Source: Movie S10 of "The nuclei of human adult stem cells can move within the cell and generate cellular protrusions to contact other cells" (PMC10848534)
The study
The authors culture human bone marrow-derived mesenchymal stem cells from healthy donors, put them in neural induction medium (containing retinoic acid and dibutyryl cAMP), and use live imaging and confocal microscopy to study the shape and position of their nuclei.

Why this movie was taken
It is one of several examples following individual nuclei after induction. Cells were transfected by electroporation with histone H2B-eGFP, which labels chromatin, so the nuclei of transfected cells are green. Untransfected cells have no green nucleus. The grey image is phase contrast, showing cell outlines, with the green overlaid in a single panel. A white arrow in the first frame points to a green nucleus. Widefield microscope, 40X objective, one image every 10 min, filmed within the first 70 h after induction medium was added. The video file repeats frames. No clock or scale bar is visible in the frames supplied; exact start and end times are not stated.

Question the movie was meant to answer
What, if anything, happens to the shape and position of the nucleus, and to the shape of the cell, over time in neural induction medium?

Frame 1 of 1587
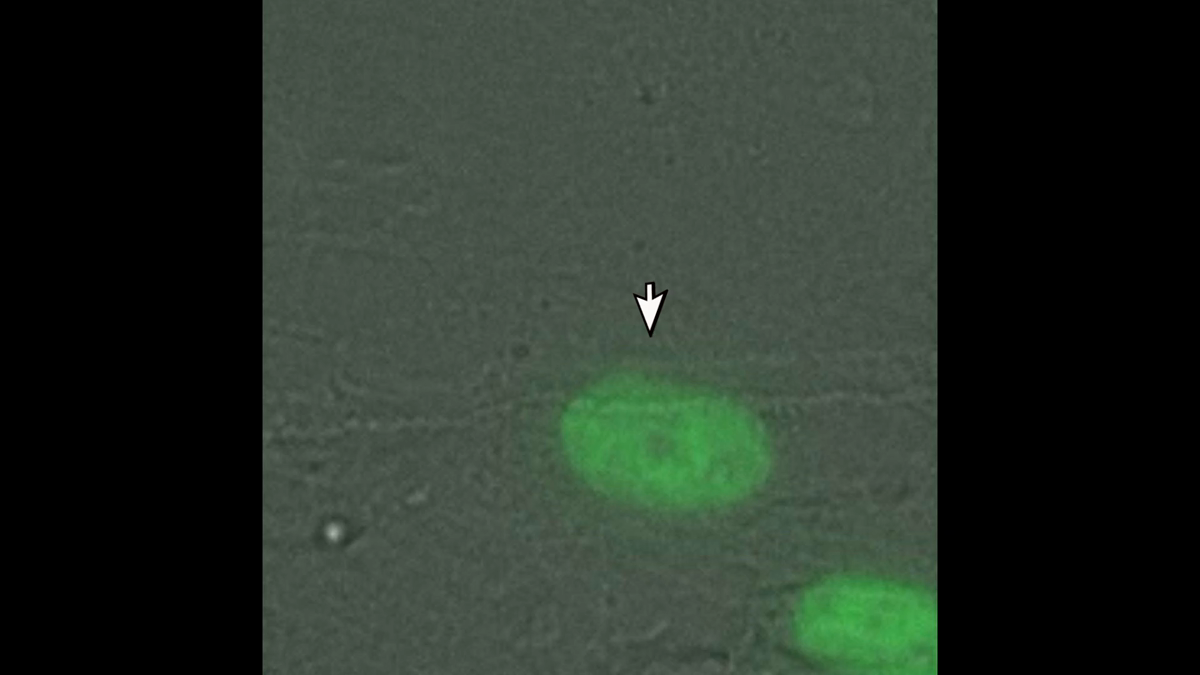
The marked mesenchymal stem cell is still flat and well spread, with its nucleus in the relaxed interphase form typical of a stromal cell. H2B-eGFP, built into its chromatin, fills a large, smooth oval with no lobes or indentations and no condensed chromosomes. The small dim area near its middle is probably a nucleolus, where chromatin is sparse. A second transfected nucleus nearby is also oval and lies at a similar tilt, so the two cells may share an alignment. The cytoplasm gives so little phase contrast that cell edges are hard to trace. The faint line crossing the marked nucleus is probably part of the moulded grid of the culture dish, which this group has used for such imaging (PMC9712539), and not a structure of the cell.

In adherent cells generally, actin stress fibres anchored at focal adhesions stretch the cell and press the nucleus flat, while LINC complexes couple actin, microtubules and intermediate filaments to the lamina. Nuclear shape and position therefore report the balance between cytoskeletal force and lamina stiffness. Retinoic acid acts through nuclear receptors on transcription, and dibutyryl cAMP activates PKA, which in many cells lowers RhoA-driven contractility. The experiment asks whether this treatment reshapes the cell and deforms or moves its nucleus. This frame supplies the starting point, though time since induction is unknown.

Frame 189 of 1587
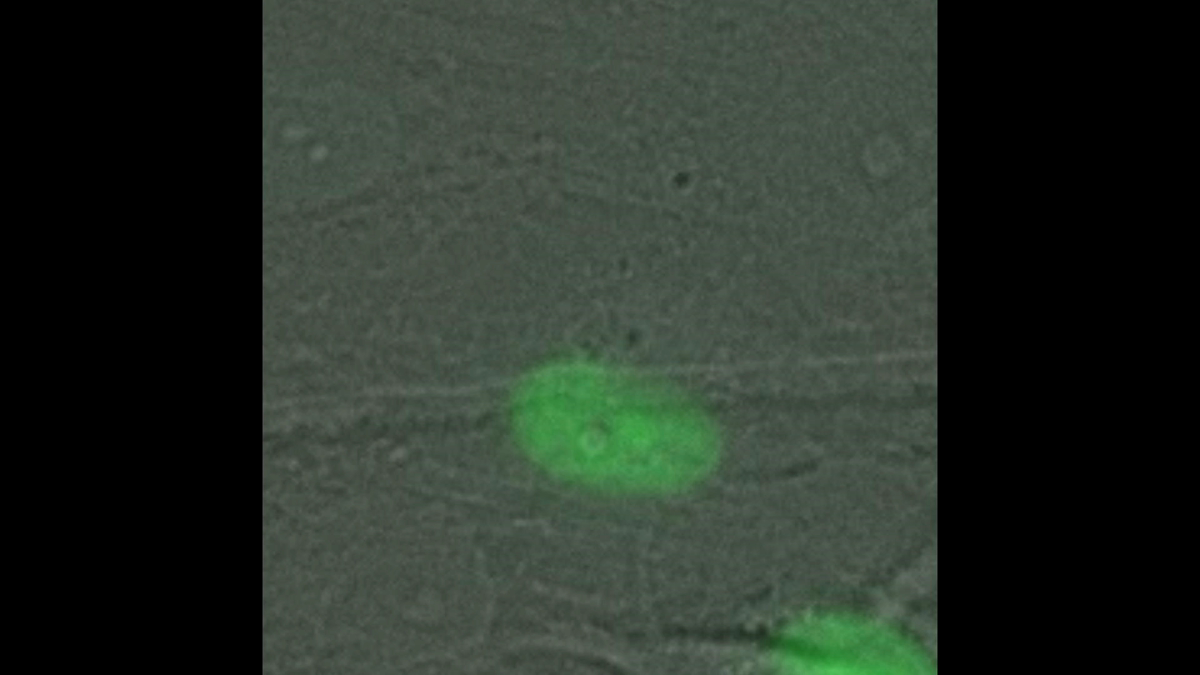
The nucleus has begun to move through the cell without yet changing shape much. It holds its place early in the interval, then moves by roughly a quarter of its length, mostly along its own long axis and away from the second nucleus. That neighbour goes one way and then returns, so stage drift cannot explain both. With cell edges still unclear, whole-cell migration remains possible, but pulling by microtubule motors or actomyosin through LINC complexes is a plausible drive.

The H2B-labelled chromatin stays in a smooth interphase oval. Its flank beside the line is slightly dimmer and flatter, which could be gentle compression or a focus effect. The line itself changes appearance only with focus, as a fixed mark on the dish would, so it says nothing about tension in the cell but does give a reference against which the nucleus shifts. Granules, probably vesicles or other organelles, gather around the nucleus before becoming less distinct. The central spot persists and sharpens, supporting a nucleolus.

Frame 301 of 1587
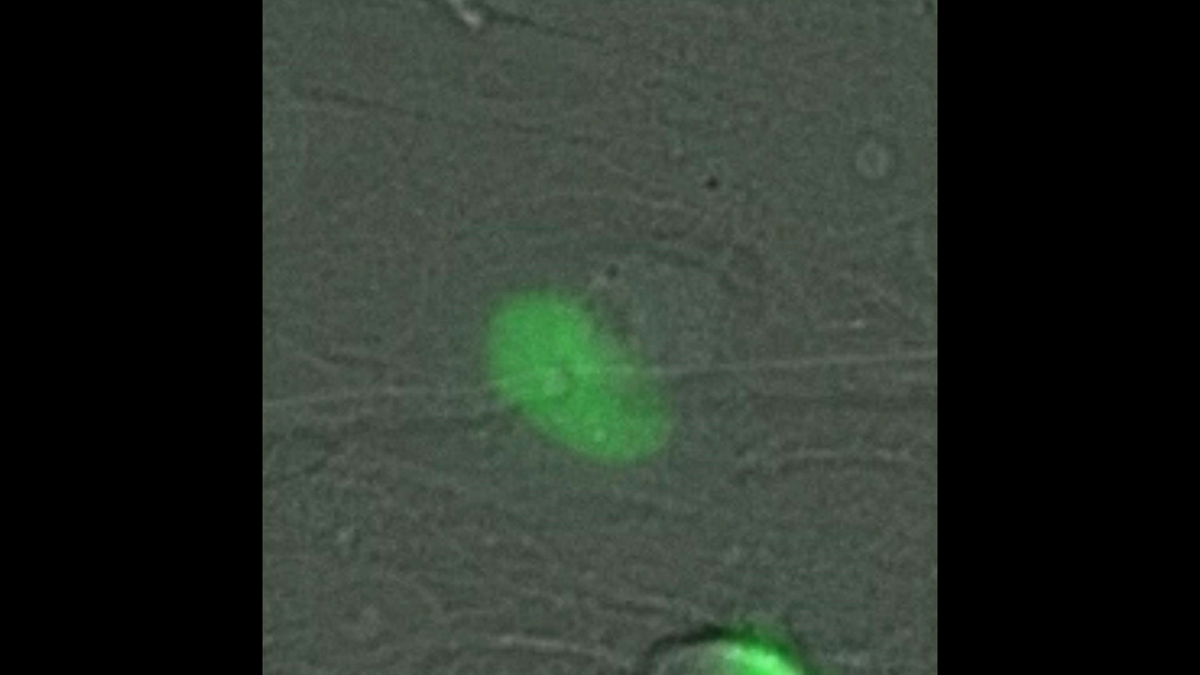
The nucleus is now turning as well as travelling, probably because cytoskeletal forces act unevenly around its envelope. Its long axis tilts gradually and in one direction by about 25 to 30 degrees, with a larger turn near the end, and it shifts by nearly a third of its length, sliding across the fixed line on the dish. The nucleolus-like spot is carried along, and the H2B-labelled chromatin remains a largely unlobed interphase oval. The flank facing the perinuclear granules stays flatter and dimmer, so that organelle-rich region, possibly around the centrosome and Golgi, may be pressing on it. In fibroblasts, dynein pulling on the envelope can rotate nuclei; turning of the whole cell also fits here.

The neighbouring cell develops a strong curved phase edge around a brighter, more compact chromatin signal. It is probably retracting and thickening, though its fate is unclear.

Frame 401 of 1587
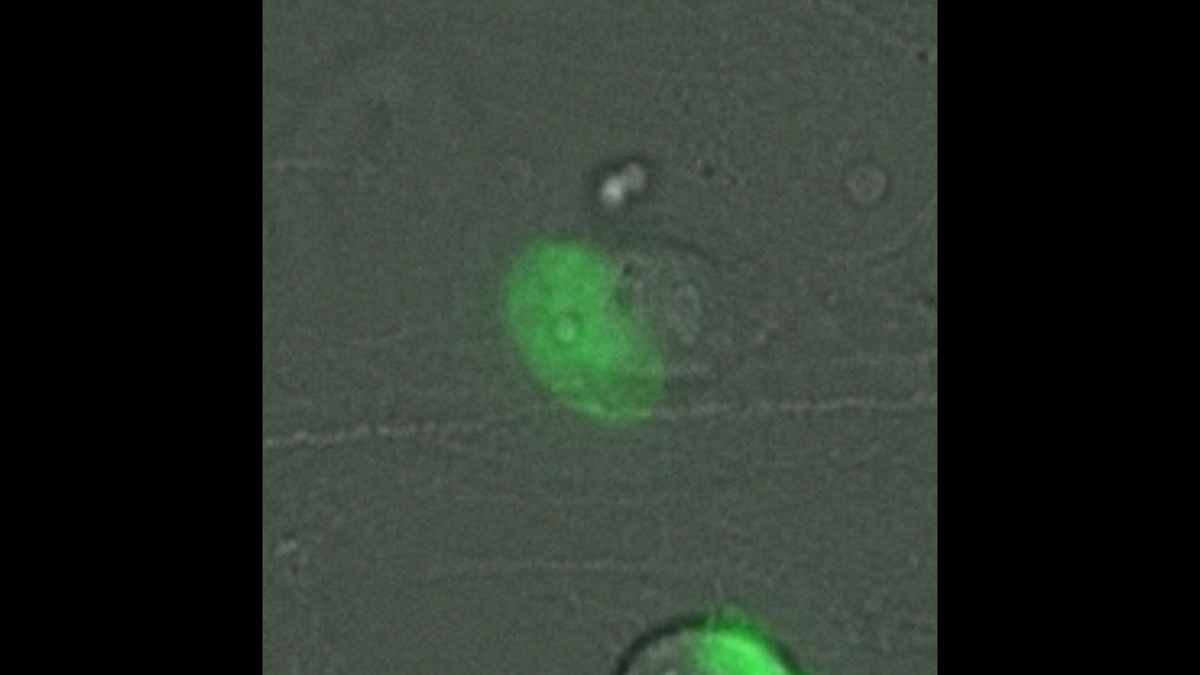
The nucleus is starting to change shape: its flank facing the perinuclear granules goes from flattened to shallowly concave, giving a slight bean form. Over the same period the granules gather into a compact, rounded domain against that flank, bordered by a faint curved phase edge that could bound an organelle cluster or be the cell's own margin starting to draw in. The concavity deepens gradually as this domain sharpens, so organelles clustered around the centrosome and Golgi are probably indenting the lamina, as happens in other cell types. Focus change, or an overlapping unlabelled cell, could exaggerate the effect. The H2B-labelled chromatin remains interphase, and the nucleolus-like spot persists. The nucleus also shifts about a quarter of its length away from its neighbour, off the line on the dish, and stands more steeply, although its new asymmetry accounts for some of that tilt.

The neighbour keeps its thick, curved edge, with chromatin at one side of the cell body; it has not respread.

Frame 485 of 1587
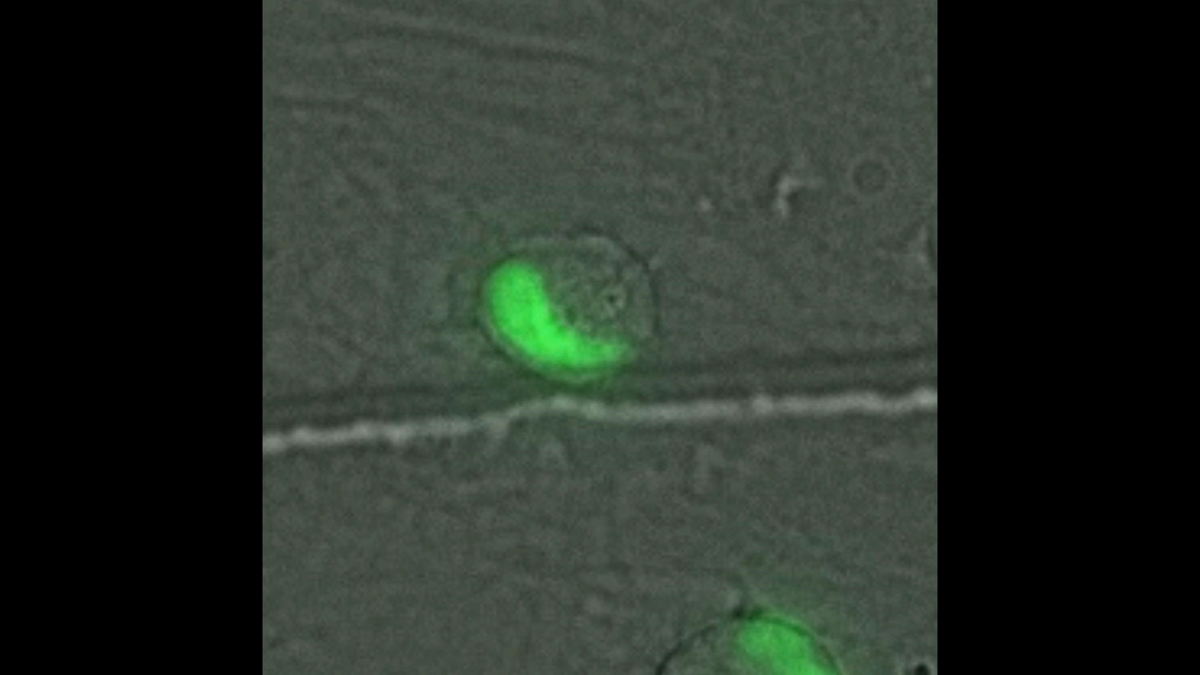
The cell has retracted its spread body and rounded up, and its nucleus is bending into a crescent pressed against one side. A dark cell edge emerges first on the granule-rich side, where the faint curved edge lay, so that edge was the cell's own margin drawing in; by mid-interval a thin tail, probably a retraction fibre, hangs from the shrinking body. Rounding takes about an hour and a half. The cell is then compact, and the concavity keeps deepening around the granular cytoplasm.

Losing adhesions and stress fibres probably releases the tension that held the nucleus flat, while crowded organelles and cortical contraction fold it. H2B-eGFP brightens as its projected area falls by about half, while the total signal changes by only about a tenth, as expected if the same chromatin is packed into a thicker nucleus. An abrupt focus shift contributes and may hide the nucleolus-like spot. Without chromosome figures or nuclear fragments, neither mitosis nor late apoptosis is evident.

The neighbour remains rounded with an off-centre nucleus, suggesting a shared response, though without an uninduced control in this movie its cause is unproven.

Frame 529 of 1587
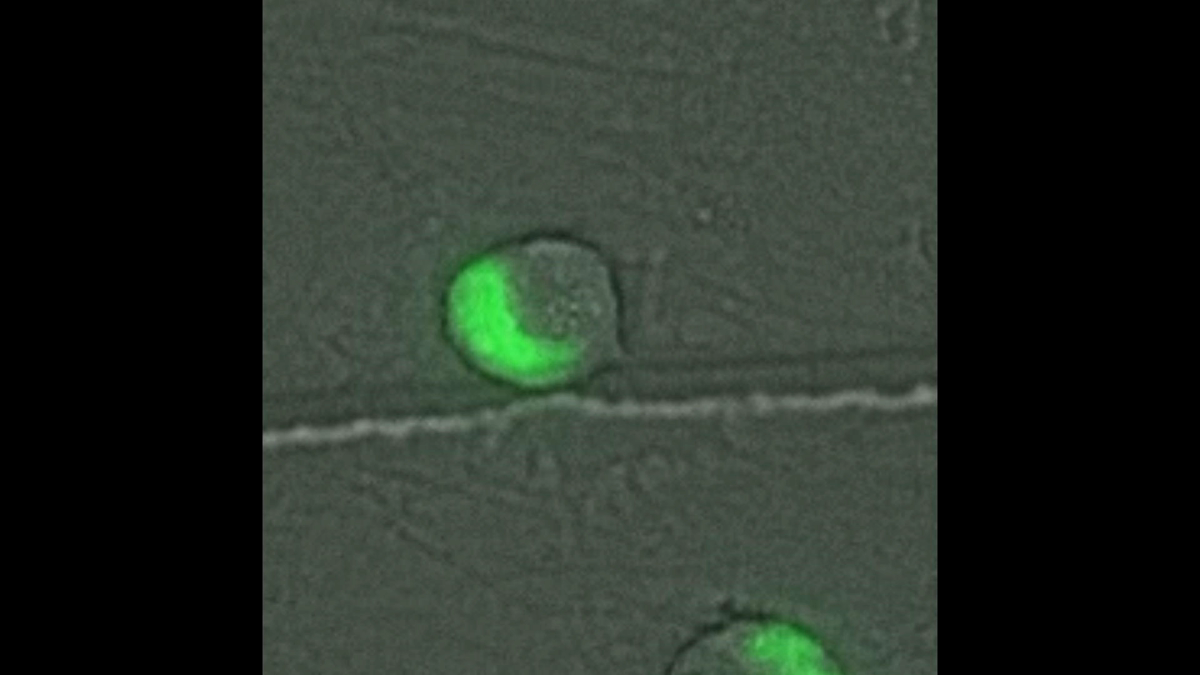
The rounded cell now creeps as a unit, carrying its bent nucleus with it. The body shifts steadily by about a fifth of its diameter, away from the neighbour and roughly parallel to the nearby line, while the line and neighbour hardly move, ruling out stage drift. The trailing margin pulls in midway, and a short point remains on that side at the end, probably a residual attachment. Weak adhesion with cortical actomyosin contraction could drive this, although no protrusion is visible at the front.

The nucleus stays lodged against the same, leading side and turns little, which argues against the cell rolling or the nucleus migrating independently. The H2B-labelled chromatin remains a crescent around the granular cytoplasm; its bend does not clearly deepen. The concavity therefore looks like a held state, probably set by organelles, cortex and nuclear mechanics. Granules rearrange within it, and chromatin shows no fragmentation or mitotic figure, so an active living cell is more likely than one dying. The neighbour also stays rounded with an off-centre nucleus.

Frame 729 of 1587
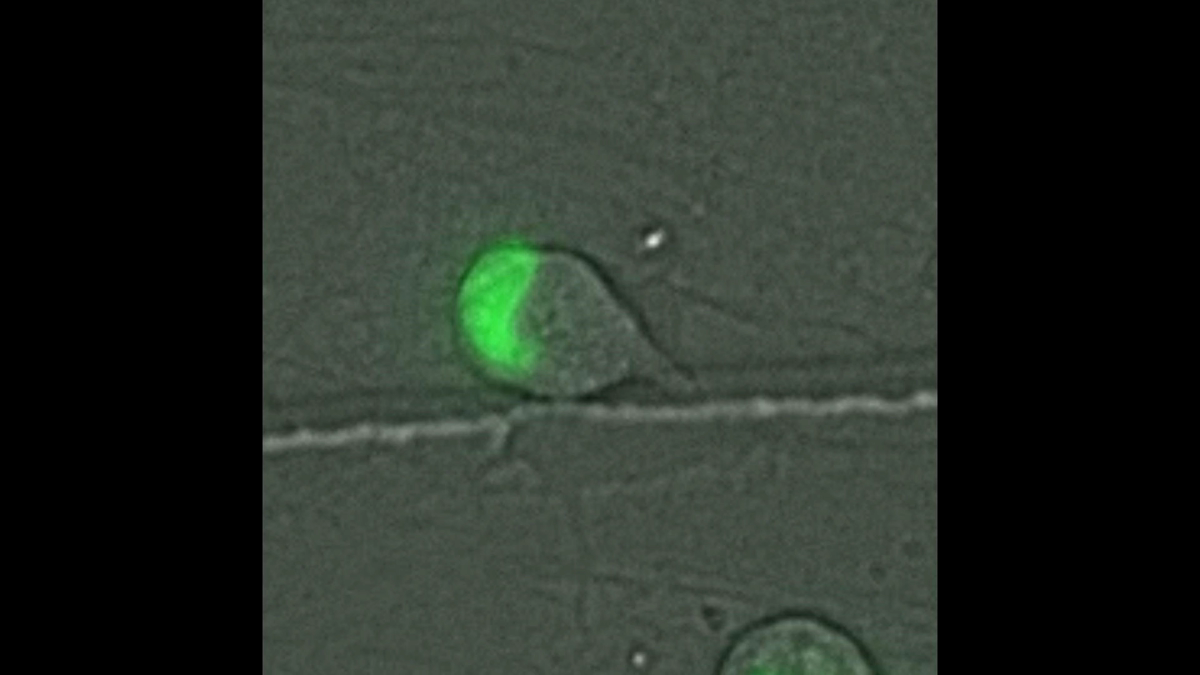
The rounded cell stops creeping and becomes polarised, drawing out a tapered process at the pole opposite its nucleus. The short point I took for a residual attachment becomes its base: cytoplasm widens into a cone there, the process partly shortens, then lengthens again. This suggests active remodelling at a persistent adhesion, probably with actin and microtubules supporting extension against cortical contraction. A stretched retraction fibre remains possible, and shape alone does not show neuronal identity.

The nucleus turns by roughly 40 degrees, mostly early on as the cone forms, then largely holds its orientation. Its concavity now faces the process more directly, so cytoskeletal or organelle forces may be aligning it with the new cell axis. The H2B-labelled chromatin remains a bright, unfragmented crescent.

The neighbour's nucleus shifts within its rounded body until it lies mostly beyond the edge of the view, leaving only a faint speckled haze over the visible cytoplasm. Its nucleus is therefore also moving off-centre; the loss of signal does not report damage or chromatin reorganisation.

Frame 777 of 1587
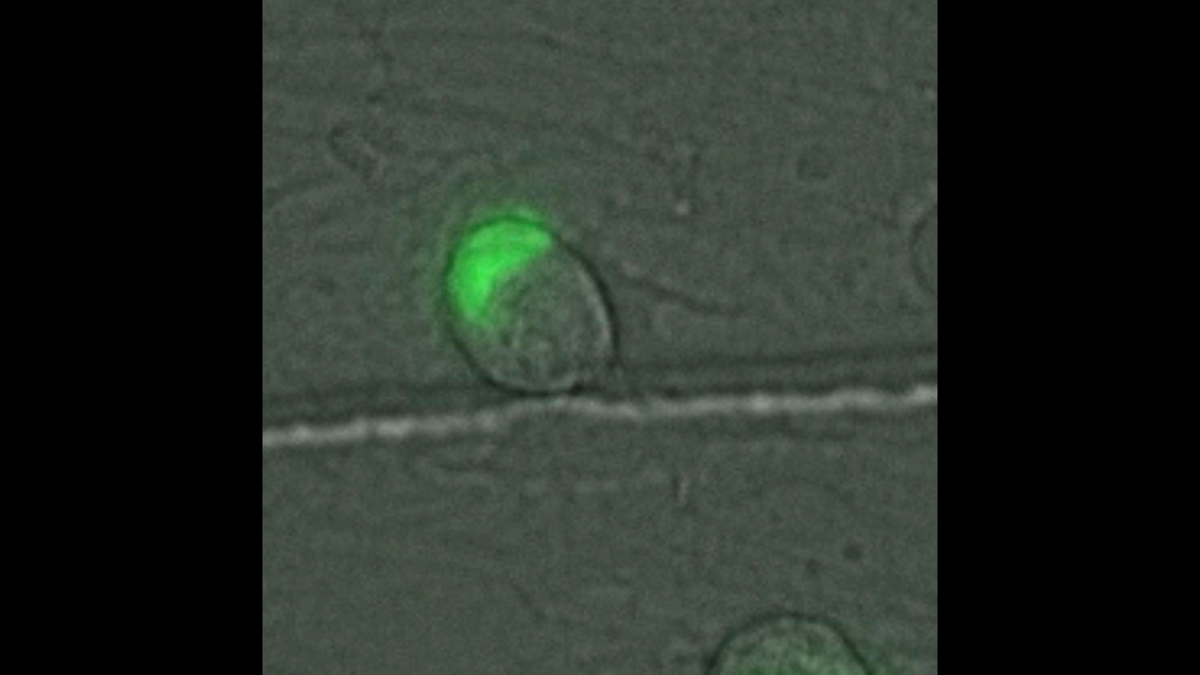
The cell withdraws its tapered process and becomes a compact ovoid, so this polarity was transient. The cone persists while the nucleus turns, then collapses quickly late in the interval, leaving only a fine point at its former base. Cortical actomyosin tension, or loss of adhesion at the tip, probably pulled the cytoplasm back. A focus shift at about the same time may hide a thin remnant, but the rounding of the cell shoulder is real.

Before the collapse, the nucleus turns a further 30 degrees or so in one direction, bringing its concavity to face the granular cytoplasm and process base, and it keeps this orientation afterwards. Holding the alignment therefore does not require the extended process; the cytoskeleton or packed organelles may maintain it. The H2B-labelled chromatin stays an unfragmented crescent at the opposite pole, and its smaller apparent area may partly reflect focus.

The neighbour remains rounded. Its nucleus lies mostly out of view, though a bright part of it shows briefly at the image edge, on a different side of the body than before, so it too is still moving.

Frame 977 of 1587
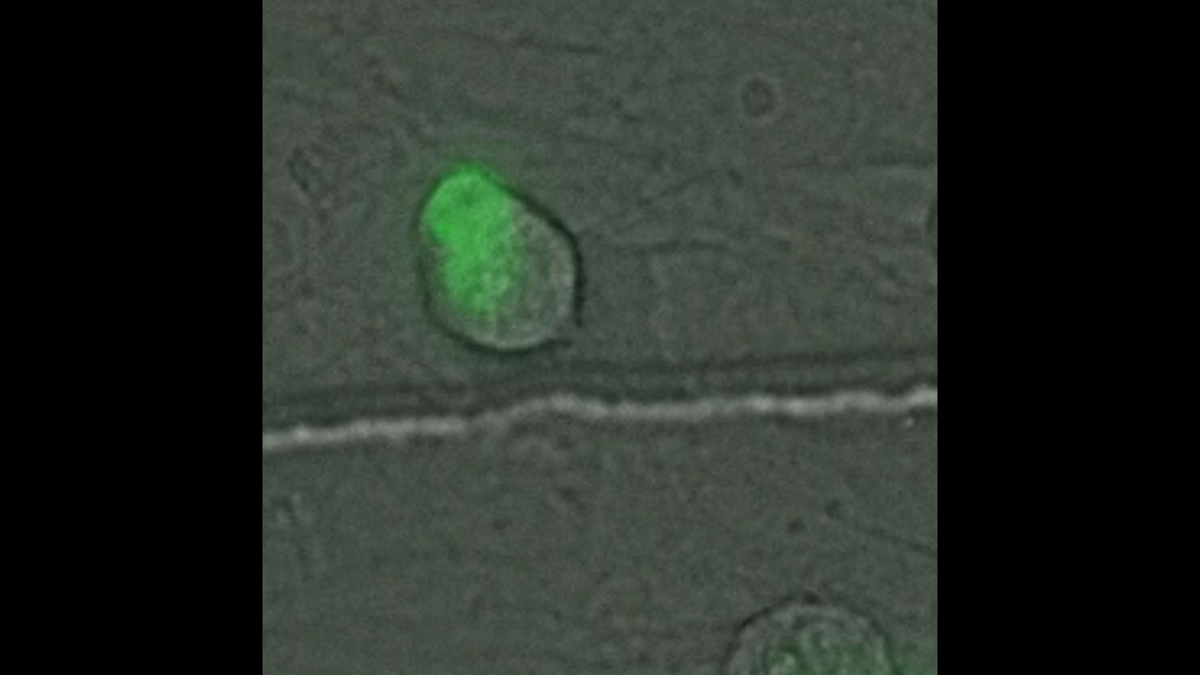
The nucleus unfolds from a tight crescent into a fuller, bean-shaped body, so its deep bend is reversible. It first turns by roughly 30–40 degrees, so its concavity no longer faces the process base, which weakens my idea of a stable alignment. Its inner hollow then fills gradually, and late on, that flank bulges into the granular cytoplasm while a shallow notch appears on the outer flank, beside a slight inward dip of the cell margin. Shifting cortical tension or organelle packing is probably remoulding a pliable nucleus. The H2B-labelled chromatin spreads and dims, consistent with flattening or looser packing, though a change of view, focus or bleaching may contribute; it shows no fragments or mitotic figure.

The tapered process was not fully withdrawn, as I said: a short stub is clear again early on. It then thins and is barely visible by the end, as the body draws away from the line, suggesting a weakening attachment. The neighbour stays rounded, with its nucleus mostly out of view.

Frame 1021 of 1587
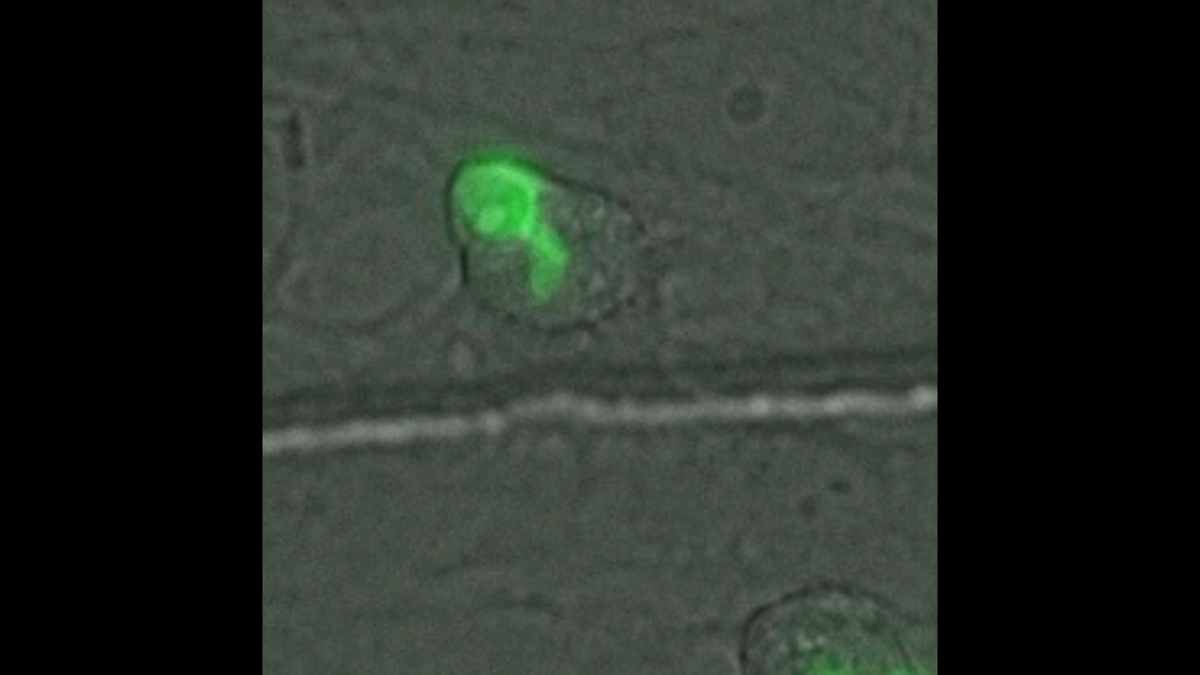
The nucleus narrows from a full bean into two unequal lobes: a rounded head against the cell margin and a slender, bent tail reaching into the granular cytoplasm, joined by a neck. The tail thins first; then, for one image, the nucleus appears as a compact ball capping one end of a briefly elongated cell, with no tail in view, before a wedge and, at the end, a distinct neck appear. The ball may be the nucleus seen end-on or truly drawn together, so the final form emerges through movement as well as squeezing. Perinuclear cytoskeleton or packed organelles probably constrict a pliable lamina. The H2B-labelled chromatin brightens again, so bleaching did not cause its earlier dimming. The lobes remain joined, without mitotic figures or clear fragmentation. The pale round spot in the head also has a phase outline, so it is probably a nucleolus, though a fold is possible.

The cytoplasm extends away from the head, and its margin becomes irregular with fine filaments, suggesting renewed cortical remodelling. The attachment I called weakening persists: a thread, then a cone, reappears toward the line, with a transient rounded profile, possibly a bleb, beside it. The neighbour stays rounded, and part of its nucleus edges back into view at the end.

